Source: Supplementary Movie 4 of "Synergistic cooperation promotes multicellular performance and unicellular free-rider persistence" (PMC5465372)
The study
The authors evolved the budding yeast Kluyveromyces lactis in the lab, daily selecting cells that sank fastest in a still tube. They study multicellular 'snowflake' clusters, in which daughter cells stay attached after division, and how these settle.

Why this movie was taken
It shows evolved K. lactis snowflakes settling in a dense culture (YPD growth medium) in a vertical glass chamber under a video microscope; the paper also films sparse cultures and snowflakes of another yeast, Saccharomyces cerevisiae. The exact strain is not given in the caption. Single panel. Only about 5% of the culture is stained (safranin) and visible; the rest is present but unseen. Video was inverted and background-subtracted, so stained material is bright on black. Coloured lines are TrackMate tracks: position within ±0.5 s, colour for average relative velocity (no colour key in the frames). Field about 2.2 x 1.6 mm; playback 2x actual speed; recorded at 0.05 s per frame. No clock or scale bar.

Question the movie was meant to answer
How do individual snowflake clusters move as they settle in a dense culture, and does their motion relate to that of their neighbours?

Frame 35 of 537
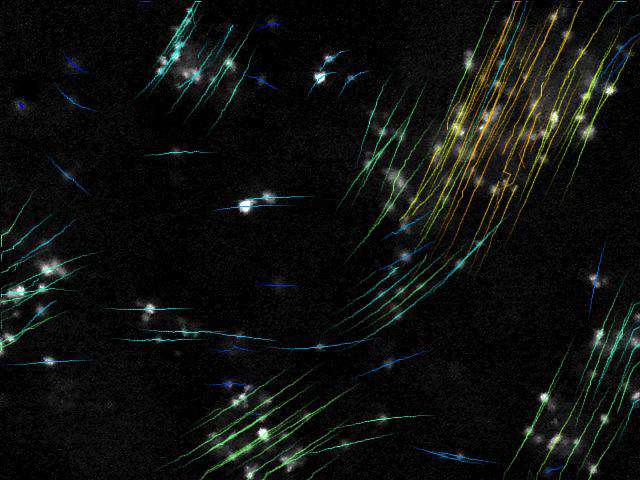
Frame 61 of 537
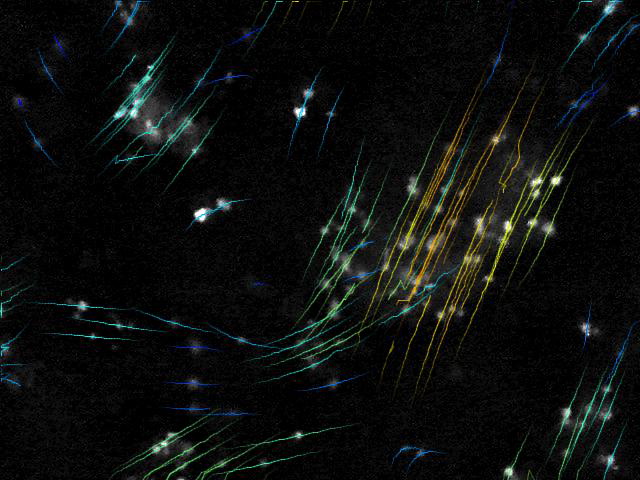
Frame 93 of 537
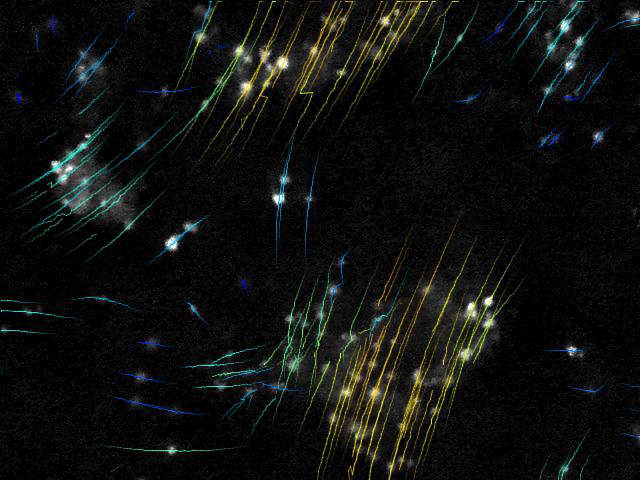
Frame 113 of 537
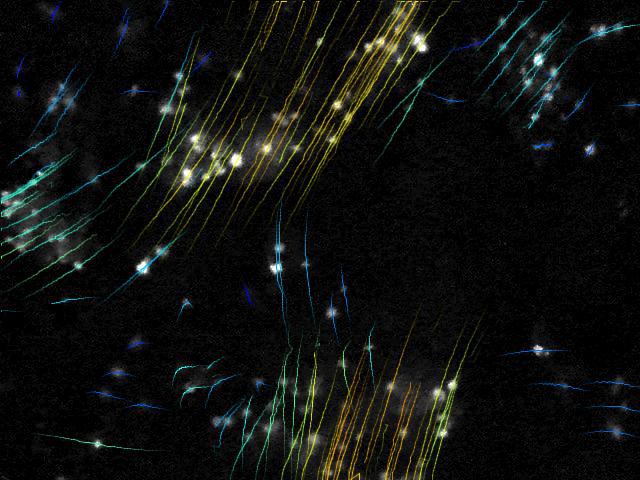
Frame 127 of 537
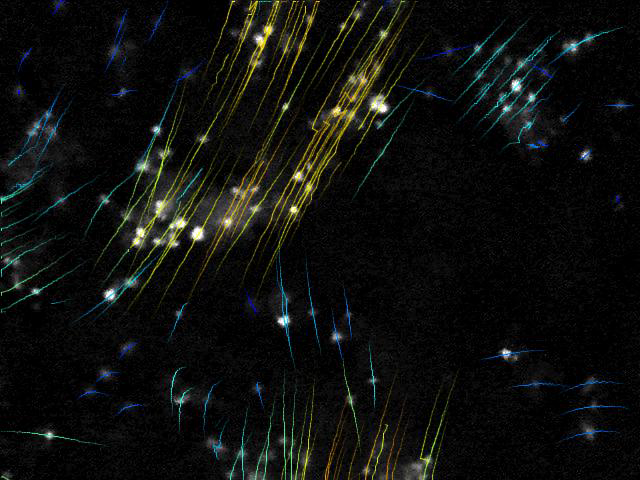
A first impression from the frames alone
Settling is synergistic: crowded clusters fall several times faster than isolated ones. Seen: crowds repeatedly fall at about 0.2-0.4 mm/s, while lone clusters nearby stall, slide sideways or sink at about 0.05-0.13 mm/s. Speed differs mainly between groups, not between bright and dim members of one group. Inference: a crowd, by shared fluid drag, adhesion or both, settles as a much larger body, so settling performance is partly a property of a group of clusters and should rise with density. The reverse of simple hindered settling, where crowding slows particles, dominates locally here. Caveat: return flow from the plumes itself slows the lone clusters, so they are not a true isolated baseline.

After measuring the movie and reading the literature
Crowded yeast clusters sink faster than lone ones
In one film of a dense culture of clumping yeast, clusters in crowds fall about four times faster than scattered ones, a result the source paper already reports and attributes to clusters sticking together into larger flocs.

What cannot be settled here comes first. These films cannot separate adhesion from shared drag, no sparse film is supplied, and my one S. cerevisiae clip is not a clean negative control. The cause therefore rests on the paper's experiments.

The observation itself is real. I re-tracked the stained clusters without the drawn lines. Of 169 crowded tracks, 165 sink faster than the median lone track: medians are 0.248 and 0.059 mm/s (70 lone tracks). Speed climbs with neighbour number, the contrast holds in 9 of 9 three-second blocks, and template matching gives the same velocities. Speed goes with the group: groups differ by 0.091 mm/s (SD), members within a group by 0.036, and brighter members are not faster. It is not universal: 12 of 70 lone tracks exceed 0.2 mm/s.

The reader's interpretation is essentially the source paper's. It reports fourfold faster settling of K. lactis in dense than sparse culture, a neighbour effect larger than that of cluster size, and the opposite, hindered settling, in S. cerevisiae (Fig. 7). Blocking flocculation with galactose slows settling and weakens the neighbour effect (Fig. 5), which favours adhesion.

My measurements from the other films are less tidy. At 138 um the neighbour effect is positive in the Floc- film (rho 0.34), not significant in the Floc+ film (0.13), and weakly positive in S. cerevisiae (0.21), where 13 of 14 tracks with neighbours beat the lone median. At 275 um S. cerevisiae is flat and both K. lactis films are positive. The Floc- clip also moves faster than Fig. 5a's range. Samples are small, but they leave room for a fluid contribution.

The reader's caveat about return flow has support. Thirteen of 70 lone tracks rise. Lone tracks within 275 um of a fast crowd fall at 0.195 mm/s (17 tracks); beyond 619 um 5 of 16 rise. This is clear in three of six time blocks. Entrainment and counterflow would produce it; hidden floc members or convection could too. The lone median still matches the paper's sparse mean of 0.06 mm/s, so counterflow alone is unlikely to make the contrast (inference).

Two claims go too far. Mean flux is unmeasured because 95% of clusters are invisible, so this clip does not show synergy; the paper's synergy rests on bulk turbidity (Fig. 6d). And settling success under selection does not simply rise with density: snowflake response falls with snowflake abundance (Fig. 3).

Verdict: a true observation, already published, with a partly supported cause; low interest.

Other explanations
1. Mainly hydrodynamic collective sinking, with little adhesion: about 15%. For: lone tracks fall faster the nearer they are to a fast crowd (rho -0.57, 70 tracks; negative in 6 of 6 time blocks, p<=0.01 in 3); short-range neighbour effects in the Floc- and S. cerevisiae movies. Against: the paper's galactose and species comparisons. Unseen floc members could also explain the near-crowd tracks.
2. Lone clusters merely held back by return flow: about 10% as main cause. For: 13 of 70 lone tracks rise; beyond 619 um from a fast crowd 5 of 16 rise. Against: the lone median, 0.059 mm/s, equals the paper's sparse mean, 3.6 mm/min, so fast crowds supply most of the contrast. That comparison crosses samples, and the paper measures displacement, not vertical speed.
3. Chamber convection or tilted frame: about 5% as main cause, likely contributor. Crowds (-0.105 mm/s) and loners (-0.073) share a sideways drift.
4. Individual size: unlikely. Brightness, a rough proxy mixed with focus, has coefficient 0.09 against 0.39 for neighbours. True diameter was not measured.
5. Tracking or colour-overlay artefact: excluded by template matching.

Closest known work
PMC5465372 (opened; source): same finding, movies and proposed cause. Left over: only the description of counterflow and near-crowd speed-up among lone clusters, not found in the passages read.
PMC13630254 (opened in part): same K. lactis system; density controls unicell persistence through attachment to flocculating snowflakes; no cluster-level velocities in the passages read.
PMC7026045 (not opened): sedimentation of flocculant wine yeasts, abstract only.
PMC5206740 (not opened): volcanic ash settling against particle volume fraction, abstract only.
PMC7514162 (not opened): hindered settling, the opposite effect, abstract only.

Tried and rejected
Spot brightness as driver: weak. Tracking error: not the cause. Rigidity of crowds: cannot separate adhesion from drag. S. cerevisiae as negative control: failed at 138 um (rho 0.21, 13 of 14 tracks), flat at 275 um (terciles 0.138 and 0.136 mm/s), so I do not reproduce the paper's negative effect from one clip. Movie 3 as Floc- control: its median track falls at 0.20 mm/s (about 12 mm/min), above the range in Fig. 5a, and 9% of tracks mostly rise, so bulk flow probably contaminates it. Movie 2: few, poorly linked tracks; not significant at 138 um. Near-crowd speed-up: clear in 3 of 6 time blocks, near zero (-0.09) in one. Bulk flux: not measurable with 95% unseen.

